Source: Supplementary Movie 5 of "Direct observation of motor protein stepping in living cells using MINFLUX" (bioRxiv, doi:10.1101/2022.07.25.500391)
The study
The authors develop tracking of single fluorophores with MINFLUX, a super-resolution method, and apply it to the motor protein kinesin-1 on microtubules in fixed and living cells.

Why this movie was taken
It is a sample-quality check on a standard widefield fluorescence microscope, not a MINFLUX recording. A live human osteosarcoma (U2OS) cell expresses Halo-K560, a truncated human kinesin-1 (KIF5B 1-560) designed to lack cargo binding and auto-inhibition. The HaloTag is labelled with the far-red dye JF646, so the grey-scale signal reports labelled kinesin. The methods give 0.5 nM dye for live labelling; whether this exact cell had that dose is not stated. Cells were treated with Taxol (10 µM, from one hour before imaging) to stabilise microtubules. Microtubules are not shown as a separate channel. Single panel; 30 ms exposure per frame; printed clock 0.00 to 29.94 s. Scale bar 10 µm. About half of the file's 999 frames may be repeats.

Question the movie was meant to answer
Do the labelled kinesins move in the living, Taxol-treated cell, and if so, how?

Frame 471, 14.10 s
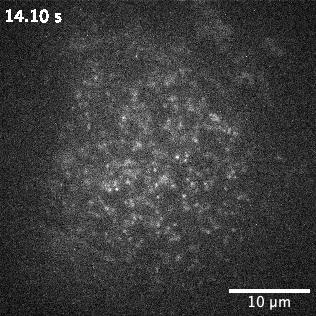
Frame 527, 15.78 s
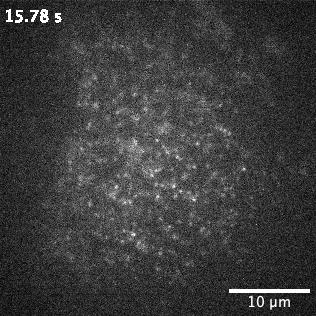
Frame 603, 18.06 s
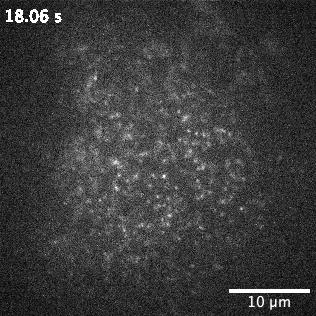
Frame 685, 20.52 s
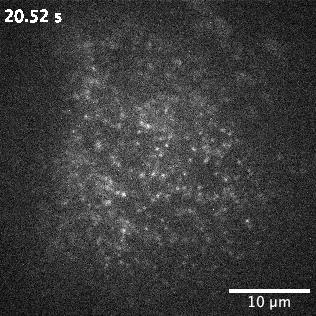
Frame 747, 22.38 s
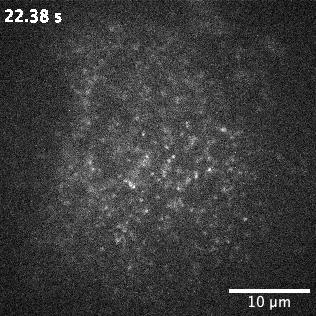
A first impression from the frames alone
Held K560 spots at three places slide or creep with a downward component within about 5 s, against the direction of walking. Seen: nearly all tracked runs go upward or upper-left. Between about 15 and 20.5 s a spot held for over 14 s slides more than 1 µm toward the lower right at about 0.5 µm/s and stops. The lower-left site creeps about 0.5 µm away from the centre, and a spot in the upper-left streak creeps downward at about 0.5 µm/s. Known: when a kinesin is anchored, its microtubule glides minus end first, opposite to the direction in which motors walk on it. Inference: these spots could be locked motors carried on microtubules that slide or bend backward, so they would report filament motion. The speeds differ and other sites hold still, so whole-cell drift does not explain them. Motors walking on a few oppositely oriented tracks remain the main alternative.

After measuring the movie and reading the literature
Two parked kinesin spots slide, perhaps backward
In one living Taxol-treated cell, two of three reported parked kinesin spots later slid about a micrometre, apparently against the motors walking nearby, which may mean that the microtubule under them moved, but no microtubules were imaged and other parked spots moved forward.

First, what is missing. The claim that parked motors ride on sliding microtubules needs a microtubule channel and a fixed-cell control. There is no microtubule channel. The fixed-cell movie is too crowded with walking motors to serve, and still yields candidates at about a third of the live rate. A third test, whether neighbouring spots move together, found nothing.

Kinesin-1 walks toward microtubule plus ends. Truncated K560 carries no cargo, so a parked spot that later moves backward needs another explanation. The first reader named three.

All three move, but not alike. The lower-left spot slid down about 0.9 µm at 0.15 µm/s. On its own line none of 8 walking runs went that way and 4 went opposite. It is the clearest backward case. The central spot crept one way, returned, then slid about 1.35 µm at 0.58 µm/s and stopped, an unbroken line in the kymograph. Three walkers near its line ran opposite and none ran with it, but a second measure slightly favoured the slide direction, so 'backward' is likely rather than shown. The upper-left streak moved down where 8 of 10 runs also go down. It is movement with the traffic, and the reader's claim fails there.

The broader claims are too strong as well. About 60% of runs go up or up-left, and net displacements of held spots split 9 up and 9 down. Of 8 fast episodes with clear local traffic, 4 went with it, 4 against and none sideways. Drift was under 0.06 µm and other parked spots stayed still.

Movement along one axis in both senses fits microtubules shifting lengthwise, which I put at about one half. A vesicle or aggregate pulled both ways, or walking on an oppositely oriented track, together remain nearly as likely. Held spots are only modestly brighter than walkers, a mild point against a dye-loaded vesicle. Gliding driven by anchored kinesin is untested, and dynein is an established alternative.

The source passages and figures I examined do not report this; movie S5 serves as a motility check. The phenomenon is known: rigor kinesin-1 speckles in U2OS show stable microtubules sliding at about 0.7 µm/s, and microtubules shift under K560 in COS cells. What remains new is small: one cell in which ordinary stalled K560 may report the same thing. Two-colour imaging with sparse tubulin speckles would decide.

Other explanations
1. Dye-bearing vesicle or K560 aggregate moved both ways by dynein and kinesin (about 25%). For: pauses, reversals, speeds; no co-moving neighbours; E is brightest and dims. Against: held spots are only modestly brighter than walkers (means 38-49 versus walker median 32, 90th percentile 43.5; walkers are under-measured by motion); K560 lacks cargo binding by design.
2. Stalled K560 resumes walking on an oppositely oriented or crossing microtubule (about 20%; the best account of the upper-left streak). For: A's speed matches Table S1 (523 ± 219 nm/s) and switching is reported for full-length kinesin; correlation on A's line leaves motors moving in the slide direction possible. Against: A moves both ways on one line; B (0.07 µm/s) and E (0.15 µm/s) are slower than walking.
3. Drift, focus or linking swaps (about 5%). Against: drift at most 0.06 µm, stationary spots, unbroken kymographs.

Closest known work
Nearest: PMC9998657 (opened), StableMARK, rigor kinesin-1 (1-560, G234A) in U2OS. Each speckle acts as a fiducial; stable microtubules slide at about 0.7 µm/s (115 events, 42 cells) and loop. Same: cell line, motor fragment, speckle logic, speed. Differs: rigor mutant, tubulin channel in some videos; I saw no comparison with walking direction in the passages read. Left as new: possible sliding of non-mutant, stalled K560 in a Taxol-treated cell, compared with nearby walkers.
PMC2749942 (opened): KHC(1-560) in COS cells; Fig. S2 shows microtubules shifting, also visible in the motor channel. Differs: shift seen in tracks of walking motors.
PMC4790857 (opened): dynein moves microtubule segments toward plus ends in LLC-PK1. Differs: bleach marks, no kinesin marker.
PMC5364406 (opened): kinesin-1's microtubules undulate more in COS-7. Differs: quantum dots, bending.
PMC3038072 (kinesin-1 microtubule sliding; cited): not in the open collection.

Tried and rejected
Drift: rejected. Tile-wise correlation for walking direction: too noisy. Hold-slide-hold search: missed the visible spot A, so its equal live and fixed rates (3.8 per 1000 spot-s) are uninformative, though they do not help the claim. Rate comparison with S1: not clean. Direction analysis in S1: no output, then too few runs. Pair co-movement: none found. On-line walking test with held jitter removed: its positive control, the downward streak, was recovered (8 of 10 runs down); supports E, mixed for A, undetermined for B, contradicts the streak claim.

